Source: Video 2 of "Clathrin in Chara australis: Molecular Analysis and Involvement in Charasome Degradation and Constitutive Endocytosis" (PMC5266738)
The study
The authors use inhibitors, live confocal imaging, electron microscopy and sequence analysis to study how plasma membrane is taken back into the large internodal cells of this alga, and what clathrin does in it.

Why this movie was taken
It belongs to the tests of inhibitors on uptake of styryl dyes from the plasma membrane, and to checks on the state of treated cells. The cell was treated with 150 µM ikarugamycin (IKA), regarded as an inhibitor of clathrin-dependent endocytosis, for 30 min. The grey signal is FM1-43, a fluorescent plasma membrane dye that labels organelles once internalised; the caption calls the labelled objects FM1-43-stained organelles. Single confocal optical sections, one panel, with the long axis of the cell horizontal. For such dye counts, chloroplasts were cleared locally beforehand with blue light. Images every 0.14 s, 46 frames (about 6 s), played at 7 frames per second. Scale bar 5 µm. No untreated control is shown in this file.

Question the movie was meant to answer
After this treatment, are dye-stained organelles seen inside the cell, and do they move, and if so how?

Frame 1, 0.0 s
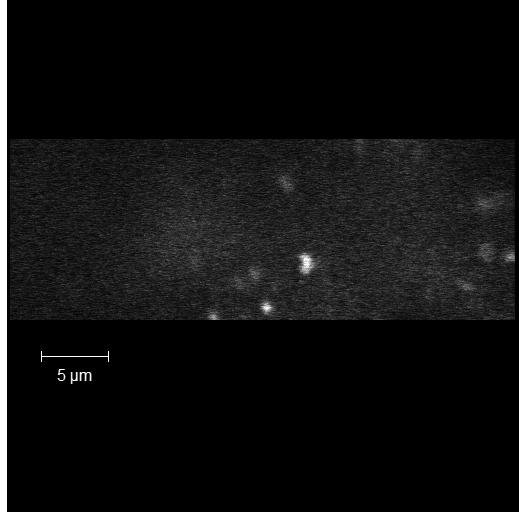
The system is the outer cytoplasm of a giant *Chara* internodal cell. Beneath the plasma membrane lies a thin, largely stationary cortex that holds the chloroplasts. Under them run actin bundles along which myosin-coated organelles drive endoplasmic streaming, known from other work to reach tens of micrometres per second. Cortical organelles move more slowly, along finer actin or microtubules or by diffusion. FM1-43 inserts into the plasma membrane and crosses it poorly, so stained internal organelles normally mean that membrane was taken up and passed to endosomal compartments such as the trans-Golgi network. Ikarugamycin should reduce the clathrin-dependent part of that uptake; the movie asks whether labelled organelles still occur and whether the cell still moves them.

After 30 min of treatment, the cell does contain dye-stained organelles: a few are bright, roughly 1 µm across, and several dimmer ones probably lie partly out of the focal plane. They are sparse and unevenly spread. Their presence suggests that uptake was not fully abolished, or that some dye entered before the block or by a clathrin-independent route. Without a control, their number cannot measure inhibition, and one frame cannot show motion. At 0.14 s per image, a streaming organelle would jump several micrometres between frames.

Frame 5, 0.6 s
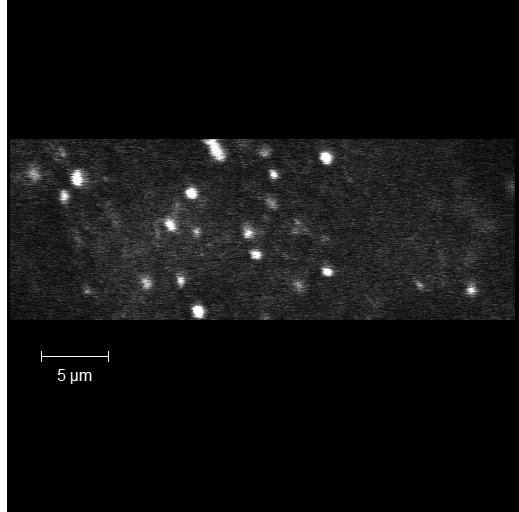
The ikarugamycin-treated cell is moving its stained organelles at endoplasmic streaming speed. One bright organelle near the middle can be matched through the last three images. It advances about 2.7 µm per 0.14 s, roughly 20 µm/s, along an almost straight path oblique to the cell's long axis. Between the last two images, several neighbours appear to shift in the same direction by similar steps. Such fast, shared motion does not fit diffusion or slow cortical transport. It fits myosin carrying membranes along aligned actin bundles and dragging the surrounding endoplasm, so that machinery and its ATP supply probably still work. The oblique path may reflect the helical streaming known in these cells. Not every organelle can be matched.

The rise from a few bright organelles to about 20 probably has two sources. The stream delivers some from upstream. At the measured speeds, however, more than half of those now visible must already have lain inside the field 0.3 s earlier, when far fewer could be seen. The diffuse signal upstream also rises, so labelled endoplasm has probably moved into the focal plane, though a focus shift is possible; 0.6 s is too short for uptake. The sparseness noted at the start was therefore local and temporary, so a single-frame count would mislead.

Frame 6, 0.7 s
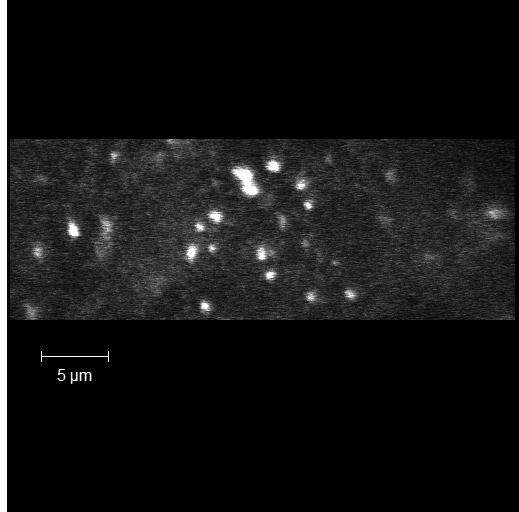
The treated cell keeps streaming in the same oblique direction, and the carried organelles do not all move at one speed. Several bright ones can be matched with fair confidence, including three in the middle of the field and near its lower edge that advanced about 2.5 µm, or 18 µm/s. A close pair moved together by only about 1.9 µm, keeping its spacing, and a dimmer organelle moved a little less. Neighbours therefore shift relative to one another rather than travelling as a rigid sheet. The slower ones may lie nearer the stationary cortex, where drag is greater, or may hold their actin bundles less continuously; one optical section cannot separate these.

The stream has also brought the bright body at the upstream edge fully into view, as two touching lobes about 3 µm long in total. It could be a cluster of endosomal organelles or two passing close together; there is no evidence that they fused.

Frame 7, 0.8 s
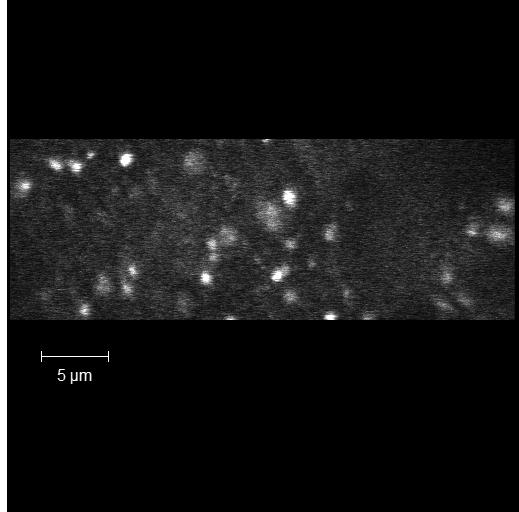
The treated cell goes on streaming toward the lower right, and its organelles also appear to change depth as they travel. An organelle beside the two-lobed body advances about 2.6 µm while staying bright. The body's best match, about 3 µm downstream, is a broad, dim patch. Dye loss or bleaching would hardly strike it alone in 0.14 s, so it more likely left the focal plane, and whether its lobes stayed together cannot be told.

Several organelles in the middle and lower field advance about 2.0-2.2 µm, or 14-16 µm/s. A likely close pair moves only about 1.7 µm, keeping its spacing as one member blurs. This supports unequal speeds in a shared flow, perhaps from differing depth or myosin attachment.

Meanwhile, a small group has appeared near the upstream edge, fitting delivery by the stream rather than new uptake. Depth changes thus add to the patchiness that makes single-section counts unreliable.

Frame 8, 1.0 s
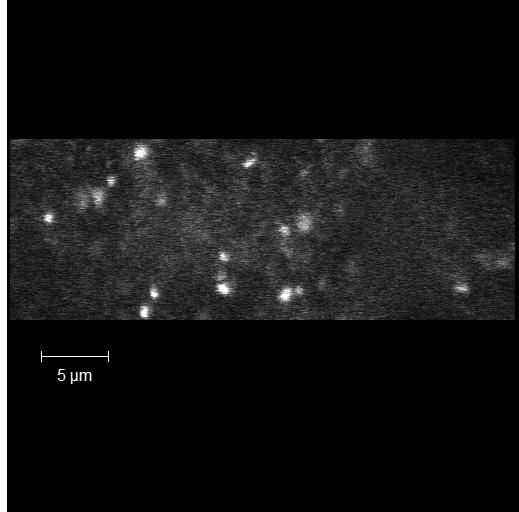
The treated cell goes on streaming obliquely, and the unequal speeds persist from one image to the next. A small group that the stream had just delivered upstream can be followed with fair confidence: its members advance about 2.5-3 µm, near 18-22 µm/s, and two of them blur as they go. The pair lower in the field moves about 2.2 µm, or 16 µm/s, roughly keeping its spacing. The slow pair near the middle advances only about 1.5-2 µm, as it did in the previous interval, so its slowness looks sustained rather than a brief pause. Probably it rides at a different depth in the velocity gradient or is less firmly coupled to myosin-driven flow.

Depth still alters what can be seen: the brightest organelle upstream has no equally bright match now, while one member of the lower pair has sharpened. Two bright bodies near the upper edge were probably carried in from outside the field. Nothing suggests that streaming is failing.

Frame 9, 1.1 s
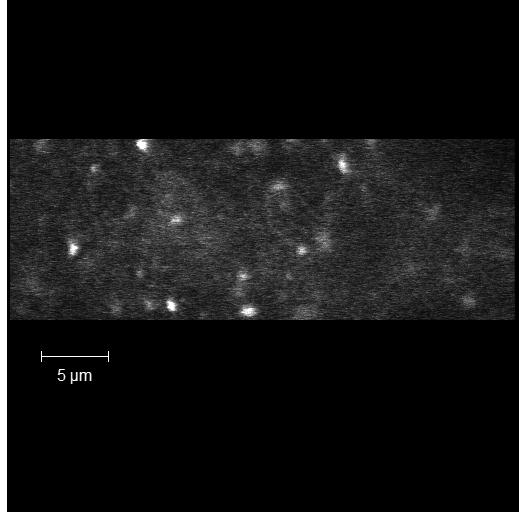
The treated cell keeps its endoplasm streaming obliquely, and neighbouring organelles drift apart within the flow. In a lower group of three, the brightest member advances about 2.5 µm (18 µm/s), the other two only about 1.7-2.0 µm. An organelle near the upstream end moves about 2.9 µm, or 21 µm/s. The mid-field pair advances about 2 µm with nearly the same spacing, so it is still on the slower side though a little less clearly than before. Shear between depths, or unequal myosin attachment, could explain this spread.

One bright organelle near the upper edge now lies almost where another sat before. It is probably a newcomer rather than a stalled organelle, because the earlier one's expected downstream position now holds only diffuse haze, as if it had left the focal plane. Several others dim while advancing, including the lower downstream pair, which fits continuing depth exchange rather than dye loss. No clearly stationary or reversing organelle can be identified.

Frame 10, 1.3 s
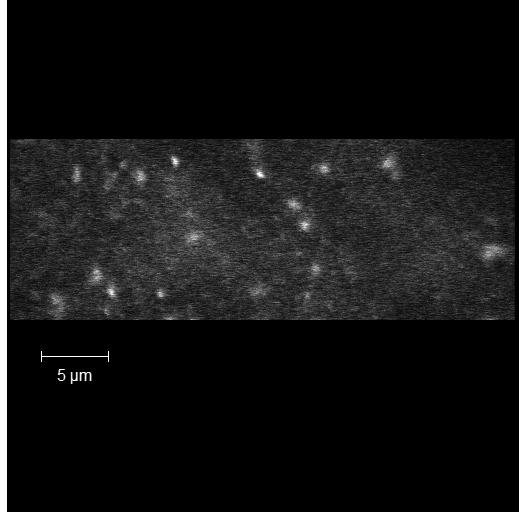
The treated cell keeps its endoplasm streaming in the same oblique direction, and fast and slow organelles still travel close together. The bright organelle near the upper edge has advanced about 2.8 µm (20 µm/s), so it is clearly being carried, whereas one deeper into the field, a little downstream, has moved only about 1.8 µm (13 µm/s) and blurred. The brighter member of the slow mid-field pair has its best match about 1.7 µm on, consistent with sustained slowness; its partner is now only haze, so spacing cannot be checked.

Organelles also seem to exchange depth in both directions. A bright one in the upper field has no match downstream, while a previously dim neighbour has probably sharpened about 2.6 µm along the stream. The two brightest bodies near the lower edge were probably carried out of the field. This turnover fits transport through a thin optical section, not new uptake or dye loss, and nothing suggests that the motor is failing.

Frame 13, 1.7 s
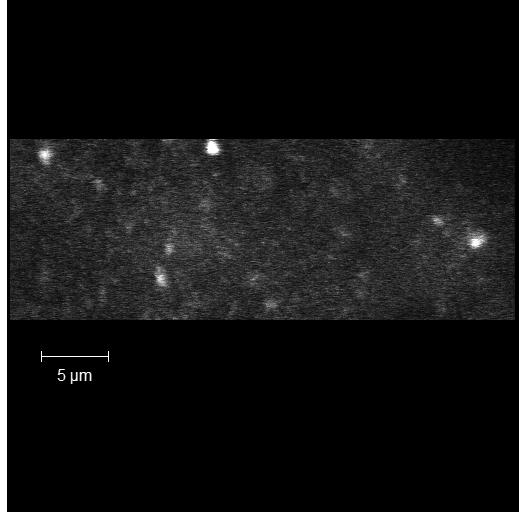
The treated cell keeps streaming obliquely, and one organelle can now be followed with fair confidence through four images, much longer than most. In the downstream half, it advances about 2.5 µm and then roughly 3.1 µm in each of the next two steps (18-23 µm/s), sharpening, peaking in brightness and dimming slightly. That rise and fall fits passage through the focal plane rather than dye uptake. A dimmer organelle behind it covers a similar distance in the last step. Meanwhile, a hazier one near mid-field moves only about 1.3-1.7 µm per step (10-12 µm/s) before it is lost, so slower transport can persist beside fast flow.

The upstream group faded almost together within 0.14 s, probably because that patch of endoplasm changed depth, though a small focus shift is possible. The brilliant body now at the upper edge lies slightly upstream of one seen there 0.14 s earlier. It is more likely a new arrival than a reversal, but this match is uncertain.

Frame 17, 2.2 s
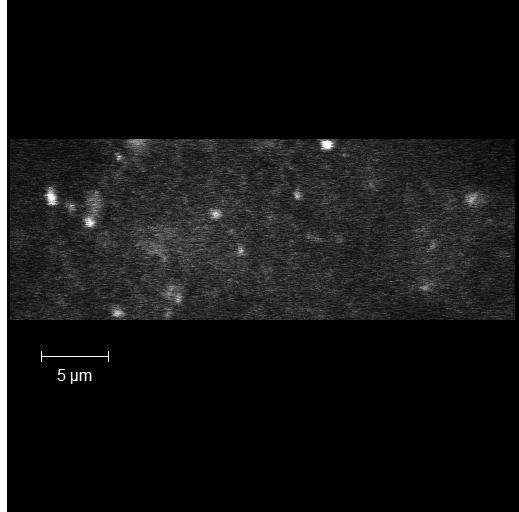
The treated cell keeps streaming, and two organelles followed through four images show steady transport. One, starting in the upper field, advances about 2.7, 2.9 and 2.3 µm per 0.14 s (16-21 µm/s), dimming as it goes. The other, lower down, moves about 2.4-2.6 µm each step (17-19 µm/s) until it reaches the lower edge. Neither pauses or reverses, as expected if many motors on aligned actin bundles drive the bulk endoplasm. Slower transport persists: in the last step, a mid-field neighbour moves only about 2 µm and a hazy organelle near the downstream end about 1.7 µm.

The brilliant body at the upper edge has no convincing match 0.14 s later, so whether it was a new arrival stays unresolved. Upstream, the stream has brought in another cluster, in which a bright organelle abuts a hazy body 2-3 µm long. This could be an organelle aggregate or neighbours at different depths. Such patchy delivery still explains the changing numbers better than uptake.

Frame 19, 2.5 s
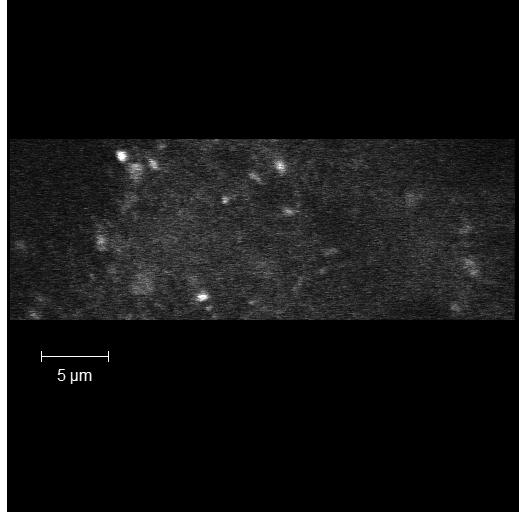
The treated cell keeps streaming, and a slow pair of organelles now persists alongside fast flow. Near the downstream end, two dim organelles about 3 µm apart advance together at only 10-13 µm/s in both intervals, nearly keeping their spacing. They also seem to travel at a shallower angle to the cell axis than the fast organelles. This probably reflects a different depth or actin track, perhaps closer to the stationary cortex, rather than a brief stall.

In the mid-upstream field, a diffuse patch advances about 2.4 and then 2.5 µm (17-18 µm/s) while sharpening into a bright organelle near the lower edge. The bright member of the recent upstream cluster does the reverse: it moves about 2.8 µm and then best matches a haze roughly 3 µm on. Its neighbours cannot be followed securely, so whether they were bound together remains open. Fresh organelles have arrived near the upper edge, consistent with continued delivery by the stream.

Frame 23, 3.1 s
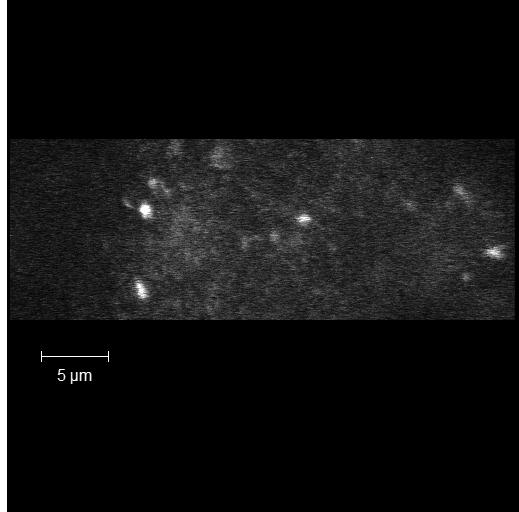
The treated cell keeps streaming, and one organelle now documents slower transport better than before. At the downstream end, a diffuse patch moves about 2.4 µm and sharpens, then advances only about 1.5-1.8 µm in each of the next three steps (11-13 µm/s). It never stalls, and its last step runs closer to the cell axis. It may have shifted to a shallower layer or another actin bundle, though a match to a different organelle in that last step cannot be excluded. Meanwhile, an organelle in the upper mid-field moves about 3 µm in the first step (about 22 µm/s), so fast flow continues nearby.

The number of visible organelles falls by roughly half and then partly recovers. Two bright bodies now in the upstream half each best fit an organelle 4.6-4.9 µm upstream 0.14 s earlier (33-35 µm/s), on nearly the same heading. Such a shared step suggests that part of the endoplasm streams faster than any organelle followed securely so far, although two matches cannot exclude bodies that rose into focus. Fast transit, depth exchange and delivery can each replenish this section. None of them measures uptake.

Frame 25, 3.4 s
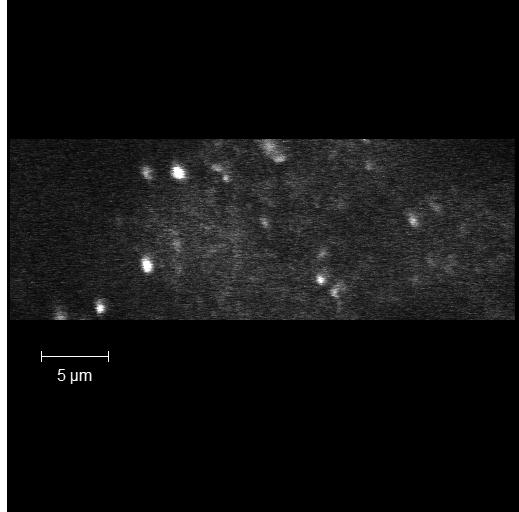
The treated cell keeps streaming, but this section catches two behaviours: organelles that can be followed, and others replaced almost completely between images. In the middle of the field, one organelle advances about 2.6 and then 2.1 µm (19, then 15 µm/s), and a hazier companion keeps pace in the second step, so their spacing holds. The brighter neighbour ahead probably moves about 2.8 µm while fading, then is lost.

The bright upstream organelles have no secure match across either interval, and several new ones are now present, some well inside the field. Depth exchange could do this, but so could faster flow. Three tentative matches in the last interval share a steeper heading and steps of 4.5-5.5 µm, or 32-39 µm/s, within the range known for characean streaming. These pairings could be chance, but they resemble the fast steps suggested at 3.1 s. Organelles that are easy to follow may therefore underestimate the fastest endoplasm.

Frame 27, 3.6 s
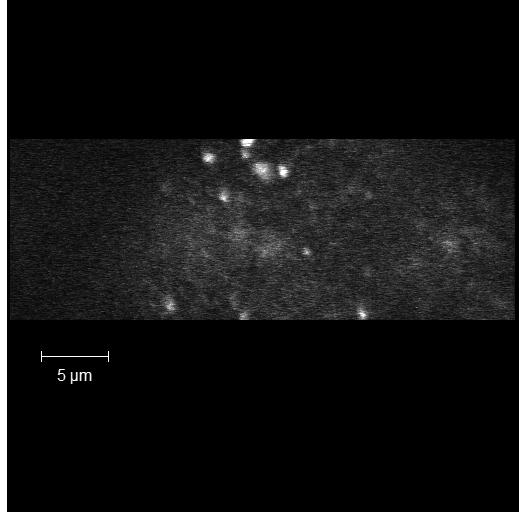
The treated cell carries some organelles about twice as fast as others, and the faster flow now has better support. Two bright organelles upstream are best matched to a pair that advanced together by about 4.5 µm in 0.14 s (32 µm/s), keeping a spacing of about 2.4 µm. Their step and heading are close to those suggested at 3.1 s. Two hazes another 4 µm or so along the stream probably mark them leaving focus. In mid-field, one organelle covers only 1.7 and then 2.1 µm (12-15 µm/s); a hazier one near the downstream end moves about 2.0 and then 1.3 µm. The fast organelles probably ride nearer the subcortical actin bundles, the slow ones nearer the stationary cortex.

Most of the cluster now at the upper edge could have entered in one such fast step; one member deeper in the field probably rose into focus. Fast transit thus joins depth change in renewing the organelles seen here. Streaming at this speed argues against broad motor failure in this cell.

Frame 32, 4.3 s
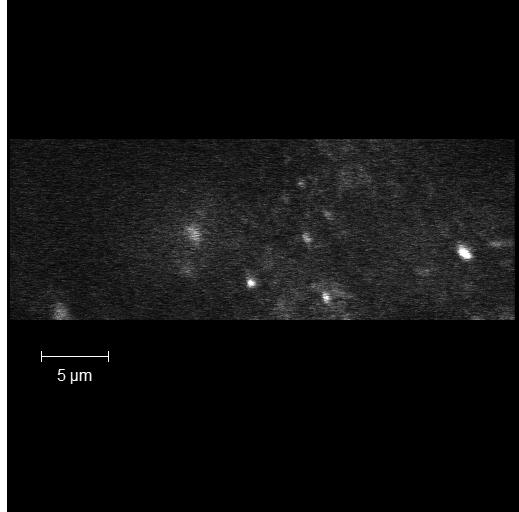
The treated cell is still streaming, and one organelle appears to pass from faster to slower flow. In the lower mid-field it advances about 2.7, then 1.9, then 1.4 µm per 0.14 s (19, 13 and 10 µm/s), its path bending toward the cell axis as it slows. The slowing organelle at 3.1 s made a similar turn, so the repeat favours a slower layer or a differently angled actin track over mismatching, though it does not prove it. Nearby organelles keep moderate speeds of about 1.5-2.2 µm per step (11-16 µm/s). Fast transport continues beside them: in the downstream half, a haze best matches what becomes the brightest organelle, advancing about 4.5 µm in each of the last two steps (32-33 µm/s) and sharpening.

The upstream third has meanwhile almost emptied of stained organelles, and its diffuse signal has sunk to about its level at the start. The edge of this dim stretch has retreated downstream for over a second, more slowly than the organelles travel. Dye loss would not be confined to one end, so a change in the depth or amount of endoplasm within the section is likelier; endoplasm can be unevenly distributed beneath such chloroplast-free windows (PMC12086157). No organelle is clearly stationary.

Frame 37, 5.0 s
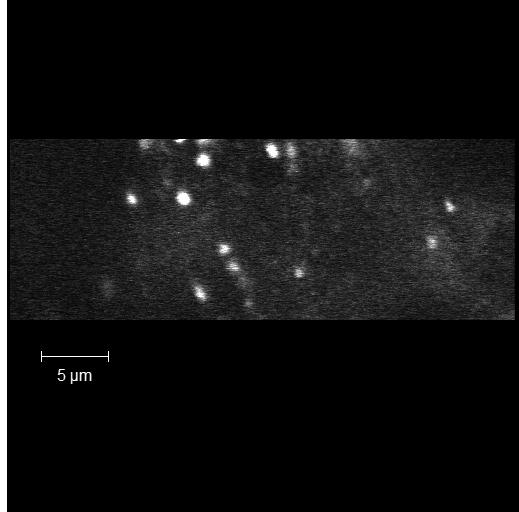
The treated cell keeps streaming, and several organelles now travel as small assemblies. The brightest body crosses the mid-field in four images at about 2.7-3.2 µm per 0.14 s (19-23 µm/s), with a small, dimmer companion beside it in at least three of them. The companion may be tethered to it or share its actin track; either is a guess. A nearby organelle advances only 1.6-2.1 µm per step (11-15 µm/s), so fast and slow transport still coexist.

Upstream, a row of organelles about 1.5 µm apart sharpens and moves some 2 µm along its own length, as if lined up on one actin bundle. Two hazes behind it probably advance about 3.7 µm (26 µm/s) into focus, and more arrive at the upper edge. The number of visible organelles thus nearly doubles in the last 0.14 s, ending the thin stretch noted at 4.3 s.

The slow row and slow organelle finish heading more across the cell than the fast hazes, so the turn toward the axis noted at 3.1 and 4.3 s is not a general mark of slowing.

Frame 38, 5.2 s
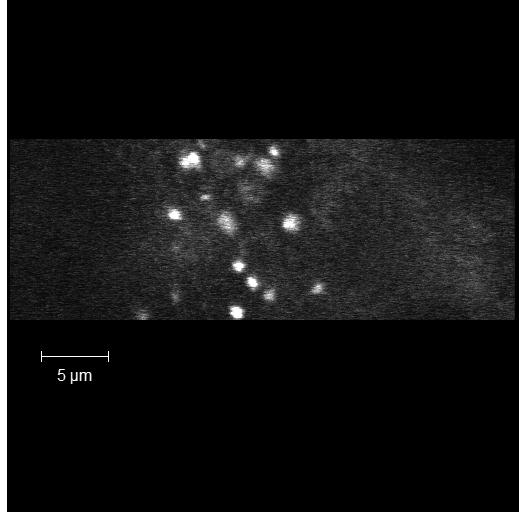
The treated cell keeps streaming, and fast and slow organelles now look like two neighbouring streams. The upstream row continues along its own length: its two rear members advance about 1.7-1.8 µm (12-13 µm/s), sharpen and keep their roughly 1.5 µm spacing, while the haze ahead probably becomes the third, sharper member. This supports a shared actin track, although each lands close to where its neighbour was, so a match shifted by one member, with little net motion, is possible. An isolated organelle ahead moves a similar 1.8 µm, which favours real transport.

Around the row, several organelles fit a common step of about 3.1-3.7 µm (22-26 µm/s), closer to the cell axis; one blurs to haze. They probably ride in a deeper layer nearer the driving bundles. The bright mid-field body has no secure predecessor. The two sharp downstream organelles are gone, either carried onward or out of focus, so the patchiness persists.

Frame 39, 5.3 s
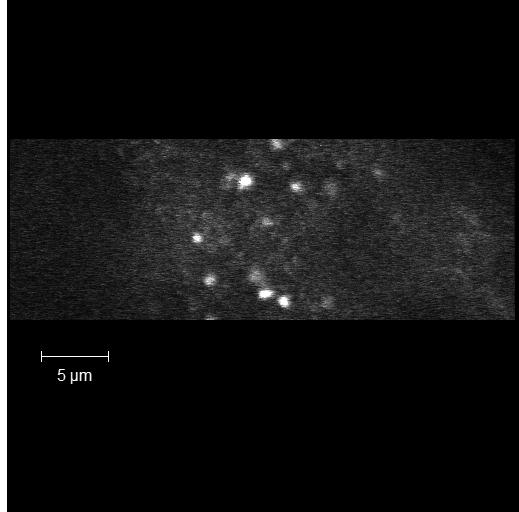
The treated cell keeps streaming, and the separation between fast flow and a slow row of organelles becomes clearer. Upstream, the brightest organelle and the nearest neighbour ahead are best matched to a pair about 4.4-4.5 µm on (31-32 µm/s), keeping their spacing of roughly 3.7 µm; a hazier body beyond probably advances about 5 µm. Their shared step supports bulk endoplasm near the driving actin bundles. The upstream body's two lobes are now one bright organelle with haze behind, so they may have separated rather than been bound.

The row fits a step of only 1.2-1.5 µm (9-11 µm/s), retaining its slightly curved arrangement while its rear member blurs and its leading one sharpens. The isolated organelle ahead moves about 1.3 µm and dims. This supports slow travel along a shared track, but each member again lands near its neighbour's former place, so a match shifted by one member remains possible. An organelle farther back moves about 2.5 µm (18 µm/s), intermediate between the two.

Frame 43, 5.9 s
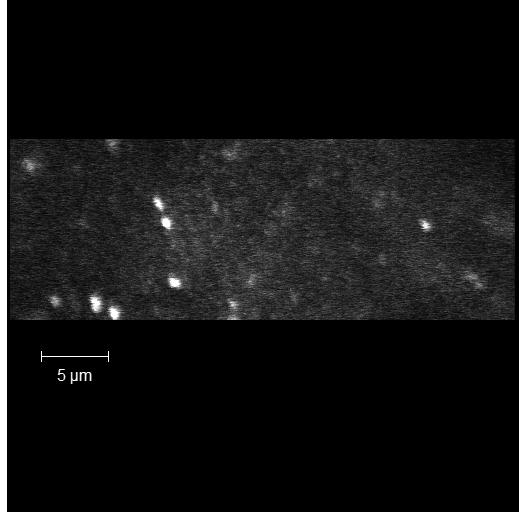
The treated cell is still streaming, and this interval gives its fastest well-supported transport. In the last 0.14 s, several upstream hazes, including an elongated one, best match bright organelles about 6 µm onward (an apparent 40 µm/s or so), along a shared heading near 45° to the cell axis. Because each image is probably built up line by line in the direction of their crosswise motion, the true speed may be nearer 30-35 µm/s. The elongated haze resolves into two organelles with about the same spacing. This agreement makes chance matching less likely and supports the steep, fast steps suggested at 3.4 s. The shared sharpening probably means that this patch of endoplasm rose into focus, though a focus shift is possible.

Elsewhere, a pair near the lower edge advances about 3.5-4 µm, then 3.2-3.7 µm (23-28 µm/s), one member blurring. The slow row disperses: its leading member probably moves only 1.9 and 1.5 µm (11-14 µm/s) before reaching the edge, while another apparently turns to haze, so members need not stay together. Layered or separately driven flow remains likely. Streaming, known to be actin-dependent in this alga, persists after ikarugamycin.

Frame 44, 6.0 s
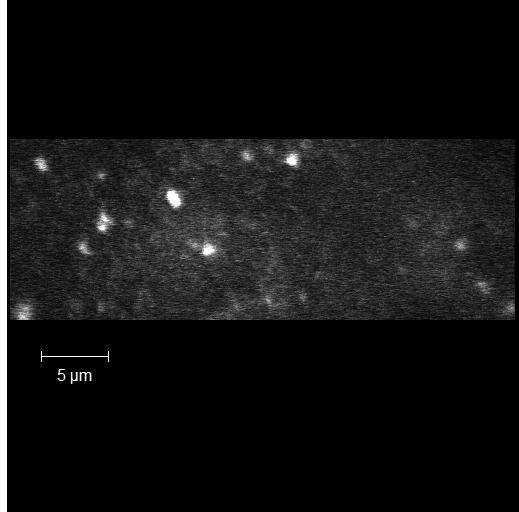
The treated cell keeps streaming, and its upstream endoplasm is again almost wholly renewed in 0.14 s. The best match for the brilliant upstream body is the haze that had been entering at the upper edge, about 6 µm back (an apparent 43 µm/s, again probably inflated by line-by-line scanning) along the same near-45° heading as in the previous step, and it has sharpened on the way. The bright pair's fate is unclear: only one sharp organelle with a haze beside it lies downstream, and either member could be its source (3.7 or 5.1 µm away). The organelles near the lower edge have mostly left, as expected at such speeds.

Toward the downstream end, transport is slower: one organelle advances about 3 µm (21 µm/s) while dimming, a nearby haze moves the same distance, and another haze probably only 1.6 µm (11 µm/s). The speed range therefore persists to near the end. In this one cell, stained organelles are present and actively carried after ikarugamycin; how far uptake was reduced still needs a control.

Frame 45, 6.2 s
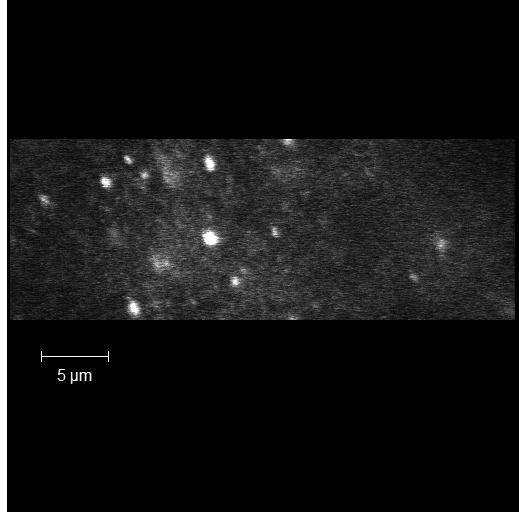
The treated cell keeps streaming, and its most brightly stained organelle has probably slowed without changing course. That body best matches one about 4 µm onward (some 29 µm/s), after about 6 µm in the previous interval, still heading near 45° to the cell axis. The slowing may mean weaker coupling to the driving bundles or a move toward the stationary cortex, and it supports the earlier view that turning need not accompany slowing. An organelle below it, toward the lower edge, probably advances about 3.1 µm (22 µm/s), while one farther back best fits a step near 5.8 µm (41 µm/s).

Downstream, one haze moves about 2.7 µm and sharpens slightly, but its neighbour covers only about 1 µm (7-8 µm/s), among the slowest likely steps yet. The new cluster near the upper edge could have entered within one fast step. One small organelle deeper in mid-field more likely rose into focus. Motor-driven transport thus continues, still unevenly.

